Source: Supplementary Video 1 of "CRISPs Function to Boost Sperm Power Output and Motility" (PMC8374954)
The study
The authors film sperm from wild-type mice and from mice lacking Crisp1, Crisp2, Crisp4 or both Crisp1 and Crisp4, extract the tail centreline in each frame, and measure beat shape, frequency, amplitude and power dissipation.

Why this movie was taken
It is the wild-type example from the Crisp1 colony (C57BL/6J x C57BL/6N), with no recombinant protein added. One cauda epididymis sperm is held to a glass slide by its head, with the tail free, in low-viscosity modified TYH medium at 25°C, 10-15 min after collection. Imaging is dark-field with a 20x objective and no fluorescent marker: bright means scattered light. Single panel. Recorded at 400 frames per second (2.5 ms apart); about half the frames in this file are repeats, so its true frame spacing is unsure. No clock or scale bar; mouse sperm are about 110 µm long.

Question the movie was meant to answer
How does the tail of a head-tethered wild-type sperm move over time, and how regular is that movement?

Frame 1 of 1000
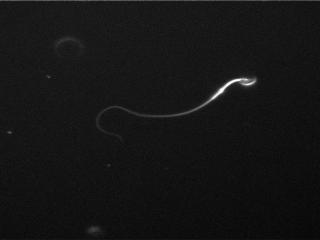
This is a single mouse sperm, a cell built around one motor-driven flagellum. The hooked head is fixed to the glass, and the mitochondria-wrapped midpiece leads into a long, tapering principal piece and a thin end piece. Scattered light picks out the thick structures, so the head and the first fifth or so of the tail are brightest, matching a midpiece about 20 µm long. A local swelling within that stretch is possibly a remnant cytoplasmic droplet.

In motile sperm, ATP-driven dyneins slide the axoneme's microtubule doublets, and structural constraints turn sliding into bends that normally travel toward the tip. CRISP proteins are added in the testis and epididymis, and some are known to modulate ion channels; this wild-type cell gives the baseline for judging their loss. Tethering turns swimming into a measurable beat, though it also changes the forces at the tail's base.

Here the flagellum holds bends of alternating direction: one in the midpiece, a long shallow reverse bend in the proximal principal piece, then a tight hook-like bend distally, where the tail thins and is probably more flexible. That shape fits a wave caught mid-cycle, but one frame cannot show that it is propagating or how regular it is.

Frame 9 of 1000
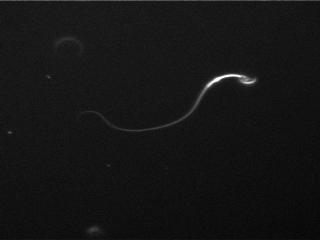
The flagellum is propagating a wave: the bends seen earlier shift toward the tip while the glued head stays in place, so the shape in the first frame was indeed a wave in mid-cycle. The distal hook opens and runs off the end of the tail, leaving only a small terminal curl, and the reverse bend behind it advances by roughly 15% of the tail's length.

At the base, the midpiece arches further, from about 30 to 60 degrees of total bend, and its curvature spreads past the junction with the principal piece. The reverse bend just beyond tightens and deepens. Dyneins on one side of the axoneme are probably driving this new curvature, with sliding of opposite sense in the neighbouring segment; mitochondrial sheath and outer dense fibres would keep the midpiece arc smooth. The swelling moves with the midpiece, as either an attached droplet or a local thickening of the sheath would.

This is only part of one cycle, so regularity is still untested, and the file's unknown clock leaves wave speed uncertain.

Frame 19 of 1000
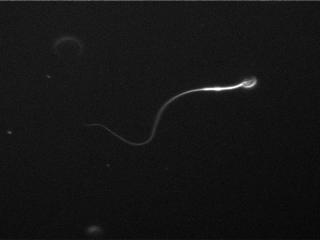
The sperm begins the opposite half of its beat. The midpiece arch relaxes, flattens, and then starts curving the other way next to the head, consistent with dynein dominance switching between opposing sides of the axoneme. Meanwhile the arch's curvature travels on into the proximal principal piece, so the base starts a new bend before the old one has left the tail.

Further along, the broad reverse bend separates into two parts: its distal end sweeps off the tip, while its proximal end advances about a quarter of the tail's length and sharpens into a tight trough. A weak opposite bend appears between them, near the tip rather than arriving from the base. It may be passive flexing of the thin end against fluid drag.

The head keeps its place but tilts as the midpiece reverses, so it is held without being fully immobile. The attachment probably yields under basal torque; a related study of tethered mouse sperm likewise treats the head as free to rotate about its tether point (PMC8159377). One reversal shows alternation, not yet regularity.

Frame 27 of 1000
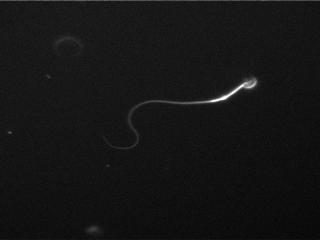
The flagellum carries its new reverse bend out of the base. That curvature, first confined near the head, moves to the junction of midpiece and principal piece and spreads shallowly beyond it, while the stretch next to the head straightens. The midpiece swings as a nearly straight lever about its anchored end, probably because its outer dense fibres and mitochondrial sheath resist tight bending while dynein-driven sliding continues beyond it.

The older arch advances by roughly a fifth of the tail's length and tightens into a compact C, while the trough ahead moves less far and becomes a hook near the tip. The two bends therefore close up. Thinning of dense fibres and fibrous sheath would make the distal tail easier to curve, though stronger local sliding could also contribute.

The weak opposite bend at the tip vanishes, as expected if drag produced it, but an active bend running off the end would look similar. The base has not yet reversed again, so regularity remains untested.

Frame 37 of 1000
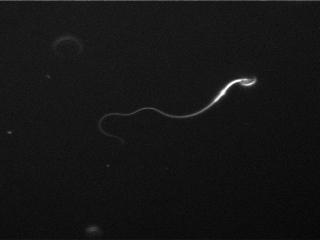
The sperm's base reverses a second time, so the flagellum has now alternated through about one cycle. The midpiece next to the head curves back into the sense of the original arch and steepens, consistent with dynein dominance switching back. Ahead of it, the reverse bend leaves the midpiece junction, enters the proximal principal piece and deepens, while the old distal hook runs off the tip. The head tilts again, supporting a compliant attachment.

The compact C does not travel on intact. Its leading part moves into the distal tail, while a separate crest of the same sense grows behind it and also travels tipward, with a shallow reverse bend between them. Because this split arises in mid-tail, drag on the thin tip is a less complete explanation for the earlier one; local dynein switching, elastic recoil or out-of-plane bending could contribute.

The base thus returns to its earlier phase, but the tail carries extra bends absent from the first frame. One cycle hints at rhythm without an exactly repeated waveform.

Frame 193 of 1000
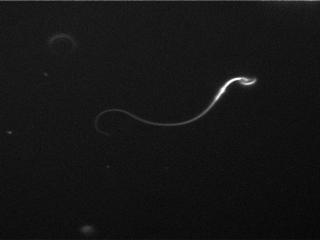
The flagellum keeps oscillating over about four more beats, each lasting between about 34 and 44 file frames; the longest includes a deeper midpiece arch. The rhythm is therefore regular but not exact. The latest cycle takes about 36 file frames, close to the first, and brings the midpiece and proximal principal piece back to almost the same curves, with the distal C in nearly the same place. Dynein switching and ATP supply appear to be holding up, though the file's unknown clock prevents a reliable frequency in hertz.

Each midpiece arch takes roughly one cycle to become the distal C, by which time the base has formed the next arch. The tail therefore holds about one wavelength. The midpiece bends by about 40-55 degrees in the arch sense but only about 20 in reverse, so the beat is asymmetric. A midpiece bowed to one side on average is also reported in other tethered mouse sperm (PMC8159377), which makes an axonemal bias plausible, though calcium or the tether could contribute.

As the first beat's split C runs off, a bright spot travels through the last tenth of the tail to its tip and the tail beyond it dims, perhaps because that stretch turns out of the focal plane. The present C reaches the distal tail without splitting, so the extra crest is not part of every beat. Basal rhythm is more repeatable than distal shape.

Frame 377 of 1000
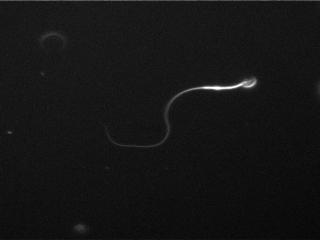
The sperm is still beating vigorously with its head held, but twice its base lingers in the arch. Just after the previous frame, and again in the latest beat, the midpiece takes about 32 file frames to swing from full reverse bend to full arch, against 12-22 in its other beats so far. The beats between these two run at about 34 file frames, so the base is not slowing steadily.

In both long beats the midpiece deepens its arch to about 60 degrees and holds it, then flattens and reverses in its usual time of about 20 file frames. One set of dyneins probably stays dominant longer before the opposing set takes over; altered calcium, ATP supply or tether load could each contribute.

While the base lingers in the latest beat, bends already in the tail keep moving tipward, so the delay is not simply repeated images. The distal C curls up and leaves the tip, and a small crest arising behind it follows, so the extra crest of the first beat recurs; the earlier long arch has no comparable crest. Each released arch then enters the principal piece as a strong bend, so propagation remains sound.

Basal rhythm is therefore less regular than the first beats suggested: bend order persists, but timing varies.

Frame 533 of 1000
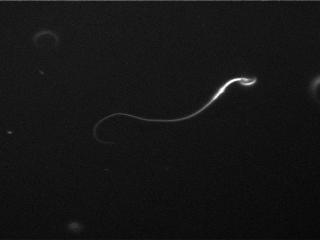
The sperm is again beating at its earlier pace: the complete beats since the last long arch take about 32-38 file frames, and the latest brings the midpiece arch, proximal reverse bend and distal C back to almost the same shape. The base goes from arch to reverse bend in about 18 frames, as in the first beat. The two prolonged arches were therefore not a lasting slowdown. Occasional delays in dynein switching could explain them, while progressive ATP loss now looks less likely.

Each midpiece arch still reaches the distal tail about one cycle later, and this time the C arrives as a single bend. The midpiece still curves more strongly in the arch sense, and the head still rocks on its tether, so the bias and attachment seem unchanged.

At matching basal phases, the midpiece looks much as it did at the previous frame, yet the distal trough is narrower and the tail beyond it rises differently. This supports a repeatable basal oscillator feeding a flexible, more variable distal tail.

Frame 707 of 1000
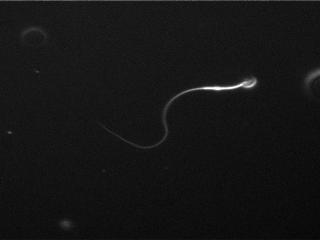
The sperm is still beating strongly, but its base again lingers in the arch phase, more mildly than before. From an early arch almost identical to that at the previous frame, the midpiece takes about 27 file frames to begin its reverse bend, between the 18 of the first beat and the 36 of the slowest. After about 36 frames the base has not quite completed its cycle. Since the delay now comes in different lengths, arch duration seems to fluctuate rather than slip by a fixed amount.

The midpiece deepens its arch for most of this time, then flattens and reverses faster, again suggesting that the opposing dyneins take over late. Meanwhile the distal C runs off the tip, and a weak extra crest behind it reaches the end and fades. Late switching may leave the distal tail time for this crest, but the first beat had one without a long delay.

The released arch enters the principal piece strongly curved behind a compact trough, so propagation shows no sign of failing.

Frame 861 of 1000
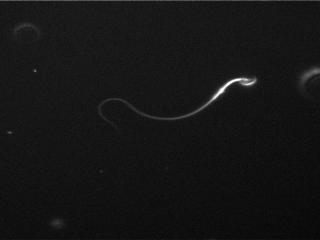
The sperm is back at its usual pace: the midpiece goes from early arch through reverse bend to nearly the same early arch in about 36 file frames. The longer arches therefore look intermittent, with no progressive slowing that would suggest failing ATP supply.

The distal tail again varies more than the base. This cycle starts with a flattened C that splits, leaving a weak crest behind it, yet ends with a single smooth C. Because the crest arises here without a prolonged arch, late basal switching is not needed to produce it.

As the split C leaves, a small bright spot appears in the last sixth of the tail and moves to the tip while the tail just beyond it dims, much as when the first beat's C split. The tail may be turning toward or away from the viewer there, scattering more light along the line of sight, or briefly folding on itself. The repeat of spot with split favours out-of-plane motion in these extra bends, and holographic imaging elsewhere finds large out-of-plane waves in sperm flagella (PMC6023239), but one view cannot confirm it.

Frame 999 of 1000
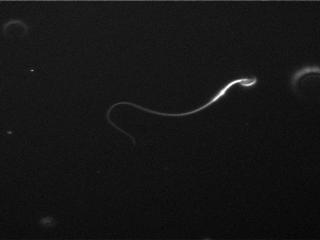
The sperm ends the movie still beating at its usual pace: the base passes from early arch to reverse bend and almost back in about 36 file frames. The midpiece starts curving the other way after about 18 frames, with no lingering arch, so dyneins on the two sides still appear to alternate on time.

Earlier in this interval the distal tail breaks into several short kinks, which travel to the tip while the base keeps its rhythm, so distal shape can be disturbed without a basal delay. In the latest beat the distal C runs off the tip without clearly splitting, while the newly released midpiece arch travels the tail's length to replace it. That new C lies slightly closer to the base, with a longer stretch of tail beyond it. Because the midpiece is also a little less arched, the sperm may simply be slightly earlier in its cycle, although distal variability could contribute.

Across the sampled beats, this wild-type flagellum keeps tipward propagation and a basal bias toward the arch, but arch duration and especially distal shape vary. Nothing indicates progressive motor failure; whether the bias is intrinsic or imposed by the tether remains unresolved.

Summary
The flagellum is a self-oscillating, motor-driven rod. Dyneins probably alternate between opposing sides of the axoneme, and each basal bend travels to the tip in about one cycle, so the tail holds about one wavelength. Frames 1-37 show one cycle: midpiece arch, reversal by about 19, a straight lever swing at 27, and return to the arch sense at 37. The movie holds about 27 beats averaging 37 file frames, without progressive slowing or loss of amplitude. Most last 30-44 frames, but two last 50-54, with swing peaks near 215 and 366. In both, the swing into the arch takes about 32 frames instead of 12-22, while the return takes its usual 20. Milder lengthening comes near 91 and 695. The midpiece bends by about 40-60 degrees in the arch sense and about 20 in reverse, and the head rocks on its tether. Beat-to-beat variation, relative to the beat itself, grows from midpiece to tip, where bends sometimes split into an extra crest. Beating is still vigorous at 999.

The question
The tail beats with sustained, tipward waves that are asymmetric at the base. The movie answers the question partly. It shows the pattern clearly (frames 1-37) and its return to similar shapes at 193, 533 and 999. Basal rhythm is fairly regular but not clock-like, with two long beats before 215 and 366. Distal shape is less repeatable (37, 353, 827, 913-925). Frequency stays unknown because the file's clock is: 37 frames would mean about 11 Hz at 2.5 ms per file frame, or about 22 Hz if the repeats are evenly spaced duplicates at 400 frames per second. Both exceed the roughly 7 Hz reported for tethered wild-type mouse sperm (PMC8159377) and captioned for companion wild-type movies, so the file has probably also lost frames. One tethered cell also cannot establish wild-type variability, free-swimming behaviour or any role of CRISPs.

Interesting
1. The midpiece swings further in beats whose arch phase is longer, most of all at 215 and 366, but also in ordinary beats. In the second hold, distal bends keep moving while the base lingers, so repeated images cannot explain it. Late dynein switching is likely, perhaps from brief calcium changes or tether load. I am sure of the pattern, not the cause. Test with calcium imaging and varied tethering.

2. The distal tail intermittently forms an extra crest, with or without a long arch. In two of the three clearest cases (37-49 and 827-841) a bright spot then runs to the tip while the tail beyond it dims, which favours out-of-plane motion; local dynein switching or recoil could still start the crest. The crest is well supported; the mechanism is not. Test with three-dimensional high-speed imaging and varied viscosity.

3. A midpiece swelling persists about three-fifths of the way from neck to junction. A Crisp1-knockout companion cell carries a round swelling right at the junction, and a wild-type companion has a smooth midpiece. A remnant droplet or a local irregularity of the mitochondrial sheath are both possible. The tail bends there at 27 as an ordinary wave passes, so nothing shows that it alters the beat. Test with high-magnification DIC or electron microscopy, comparing curvature in sperm with and without swellings.

